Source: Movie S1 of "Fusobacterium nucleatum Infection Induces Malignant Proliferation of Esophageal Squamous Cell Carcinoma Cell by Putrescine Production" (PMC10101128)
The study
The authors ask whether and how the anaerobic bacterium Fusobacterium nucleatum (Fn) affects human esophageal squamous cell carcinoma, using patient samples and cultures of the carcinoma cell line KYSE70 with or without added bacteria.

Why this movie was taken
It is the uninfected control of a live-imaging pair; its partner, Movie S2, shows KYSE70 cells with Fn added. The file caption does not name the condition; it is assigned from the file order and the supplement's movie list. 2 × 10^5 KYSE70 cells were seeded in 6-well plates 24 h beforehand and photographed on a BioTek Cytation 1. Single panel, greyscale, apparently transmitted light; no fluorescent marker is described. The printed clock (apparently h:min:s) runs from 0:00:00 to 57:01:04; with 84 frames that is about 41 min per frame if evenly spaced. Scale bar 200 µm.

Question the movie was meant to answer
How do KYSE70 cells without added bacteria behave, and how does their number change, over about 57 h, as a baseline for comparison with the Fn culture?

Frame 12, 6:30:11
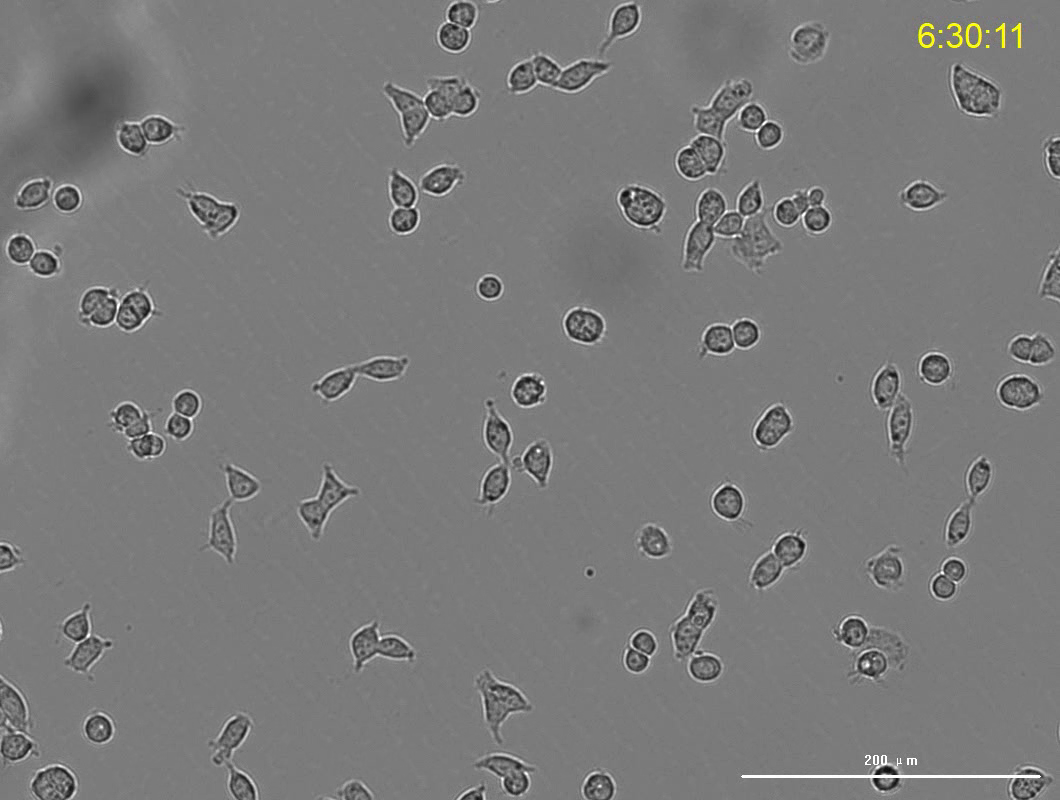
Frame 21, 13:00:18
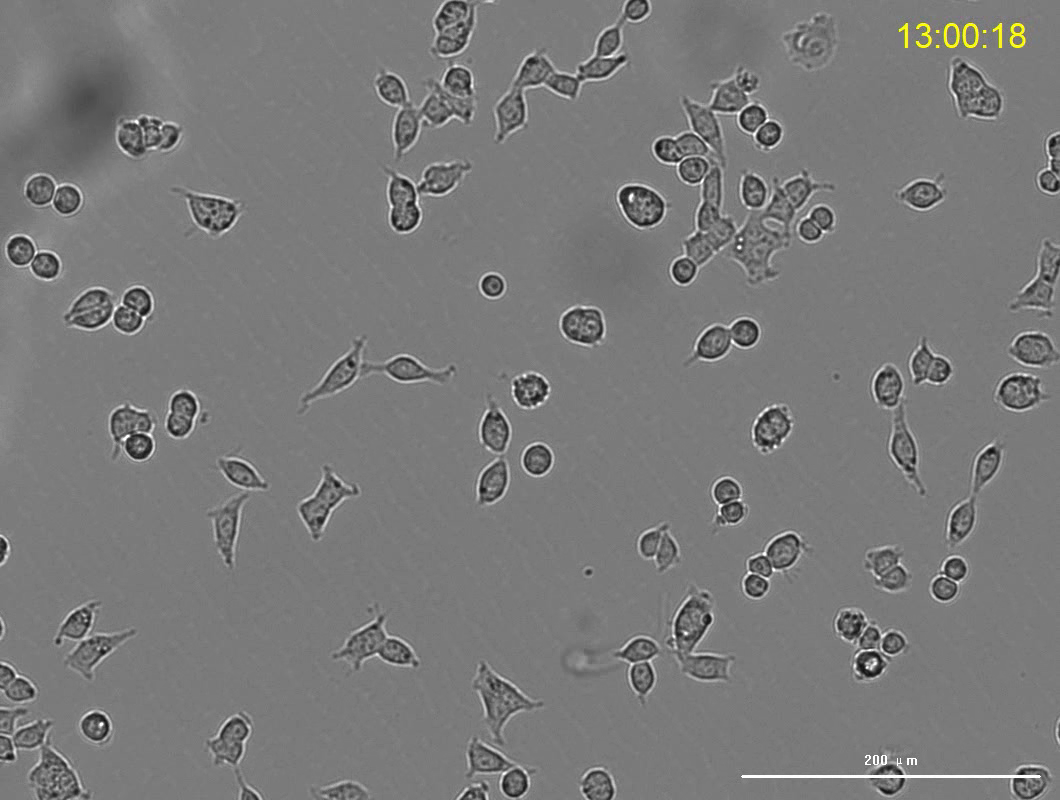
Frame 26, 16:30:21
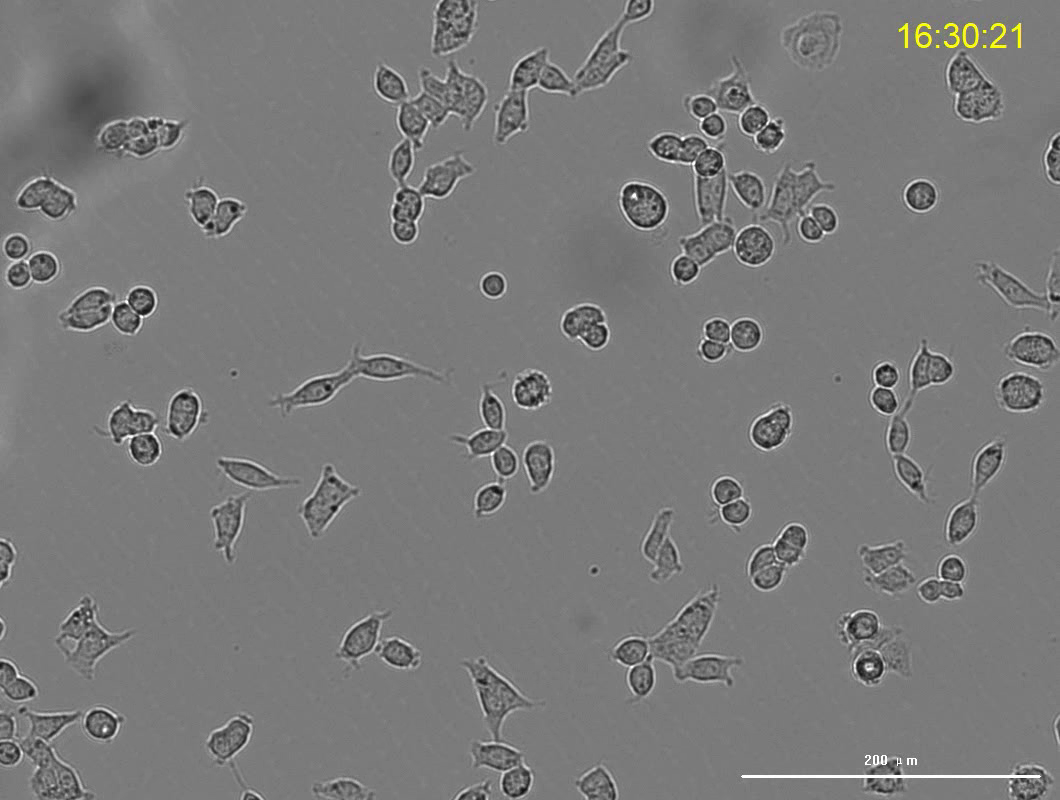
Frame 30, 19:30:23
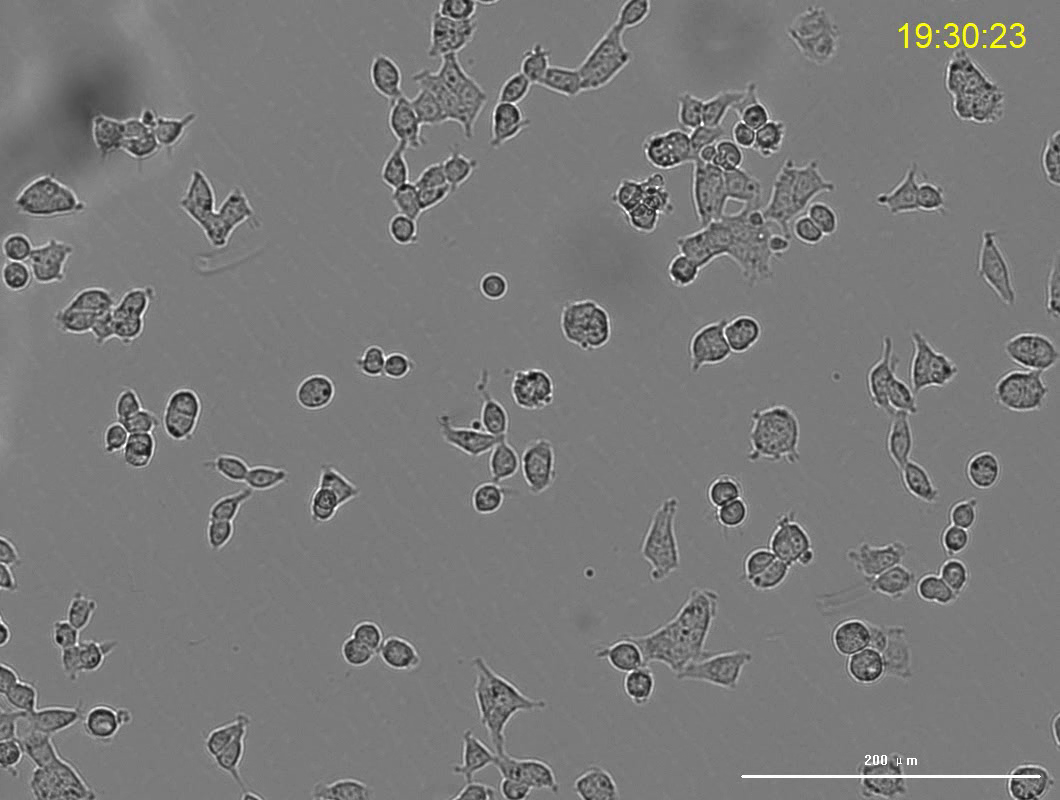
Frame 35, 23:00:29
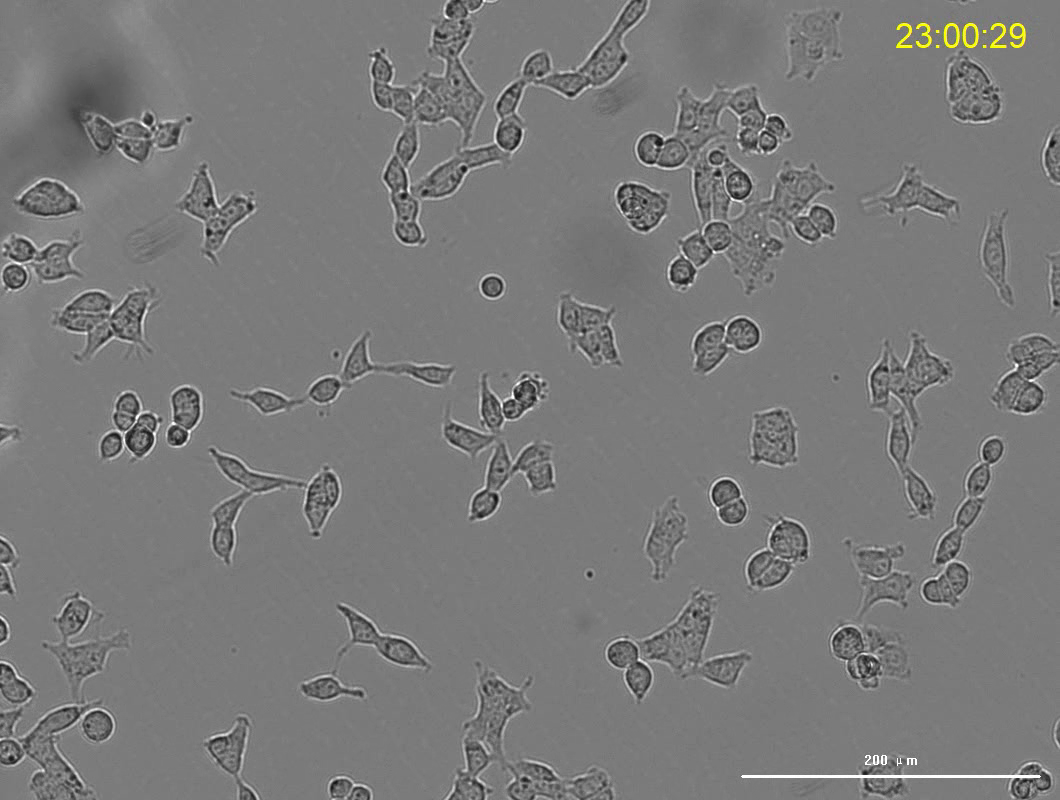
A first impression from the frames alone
An apparently failed division is followed, about 20 h later, by splitting into three bodies in the same cell. Seen: the cell is two-lobed with blebs at 1 h and a single round body again by 2 h. It is covered in blebs in nearly every sampled frame from 5.5 to 20 h. It then gives two bodies by 21.5 h and three by 22 h, blebs strongly at 23 h, and spreads with its neighbour by 27-28.5 h. The notes describe these steps separately, but the position is continuous, so they form one history. Established: failed cytokinesis leaves a binucleate, tetraploid cell with extra centrosomes, which can cause a multipolar next mitosis. Inference: this cell shows furrow regression, one long cycle with an unstable cortex, then a multipolar division with living progeny, all without bacteria. It would be a baseline source of aneuploidy to subtract from any Fn effect. Alternatives are sequential ordinary divisions, or a loosely attached pair whose border was briefly hidden.

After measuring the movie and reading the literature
Two hidden sister cells dividing one after another
A cancer cell that seemed to fail to divide and later split into three is more likely two tightly pressed sister cells, one of which divided in two shortly before the other.

The test that would settle this, a nuclear or membrane marker, does not exist for this movie. What follows concerns one target cell and five comparison pairs chosen by eye.

The reader proposed that a KYSE70 cell failed to divide at about 1 h, lived on as one tetraploid cell, and split into three 20 h later. Most visible steps are real. The cell is a smooth sphere at 0:30, two-lobed at 1:00 and one outline at 1:30. It then blebs for hours and grows from 559 to 930 px. The three-way split is not what the pixels show. At 21:30 there are two smooth spheres of equal size, each near the original dividing cell. At 22:00 one has become two small bodies holding 84% of its modelled volume, while the other is still a single full-size sphere. At 23:00 that sphere blebs in turn. The simplest account is two cells, one dividing first; division of the second is inferred.

Were there two cells between 2 and 20 h? Of five sister pairs seen first as two bodies, two lost their border by eye and later showed two bodies again, one S2 pair did so partly, and two kept a border or gap. So hidden borders happen, but are not the rule. In three of the five, a 'one large, two small' frame appears, so that picture needs no multipolar mitosis.

Two results count against this reading. The target was rounder from frame 5 to 23 than the border-losing pair measured beside it, and only two of five pairs hid their border fully. Two other measurements decide nothing: the area after division overlaps that of clearly separate pairs, and a search for an interior line could not find the known compact pair. The irregular clock also hides the separation at 21:00. I therefore put about 70% on hidden sisters and about 28% on some form of furrow regression.

The source paper uses the movies only to compare proliferation; the text passages, all four figures and the searched supplement do not report this. Failed cytokinesis followed by multipolar division is documented after chrysotile (PMC4891019) and heat (PMC6721694). The movie adds no evidence for a baseline source of aneuploidy. Its practical lesson is narrow: in this recording, a merged outline after two lobes is not enough to score a failed division.

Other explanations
1. Furrow regression, binucleate cell, then bipolar division at 20:30-21:30 and a second division of one product (about 12%). For: round outline, no border in frames 5-23. Against: a product dividing again within 30-60 min is not a normal cycle. Nuclei untested.

2. Furrow regression, then multipolar division with furrows in stages (about 10%). For: volumes near 2:1:1; multipolar division of tetraploid cells is documented. Against: the full-size sphere stays smooth beside the two halves and blebs later; 3 of 5 known two-cell pairs give the same picture. Spindle poles untested.

3. Regression, later separation of a binucleate cell outside mitosis, then ordinary division (about 6%). Not separable without a membrane marker.

4. Image artefact or another cell moving in (about 2%). Against: stable field, isolated cell followed in every frame.

Growth does not decide: area 559 to 930 px, about a doubling of volume, fits all of 1-3 and the main reading.

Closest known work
Nearest, passages opened: PMC4891019. Chrysotile-treated RPE-1 and LC-HK2; daughters separate, approach and fuse into a binucleate cell, and such cells reach multipolar mitosis. Same as the proposed history; differs in fibre treatment and cell line.

PMC6721694 (passages opened): heat-stressed MGC-803 and MCF-7; cells from failed cytokinesis or fusion divide multipolarly more often than bipolarly. Differs in heat.

PMC3208627 (passages opened): tetraploid cells, cytochalasin B in at least one assay; multipolar spindles in 36% of HCT116 and 93% of HeLa tetraploids. Tetraploidy is not shown in our cell.

PMC9822260 (passages opened): sister interdivision-time correlations; background for near-synchronous sisters; no compaction.

PMC2289843, PMC13325660, PMC6702736: listings only, not opened.

One KYSE70 search listed no live-imaging report of failed division or sister compaction. Left as new: at most one unlabelled example in KYSE70, more likely ordinary.

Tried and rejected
Interior-line search: blind, since a known compact pair overlaps single spheres. Area after/before division: does not discriminate. Two-lobe outline measure: finds the visible lobes of frame 3 (0.245), but its long single-cell control failed because the tracker moved to the target; only frame-1 spheres (about 0.01) serve. Circle fit: failed on the middle body of frame 34; replaced by seeded segmentation, which itself assumes ellipsoids. Segmentation with halo: merges with the neighbour from frame 34; used only before. Count of a fourth daughter: not resolved. Two further compact bodies in S2 and one at S1 (772,430): origin not seen as two cells, so left out of the 5.

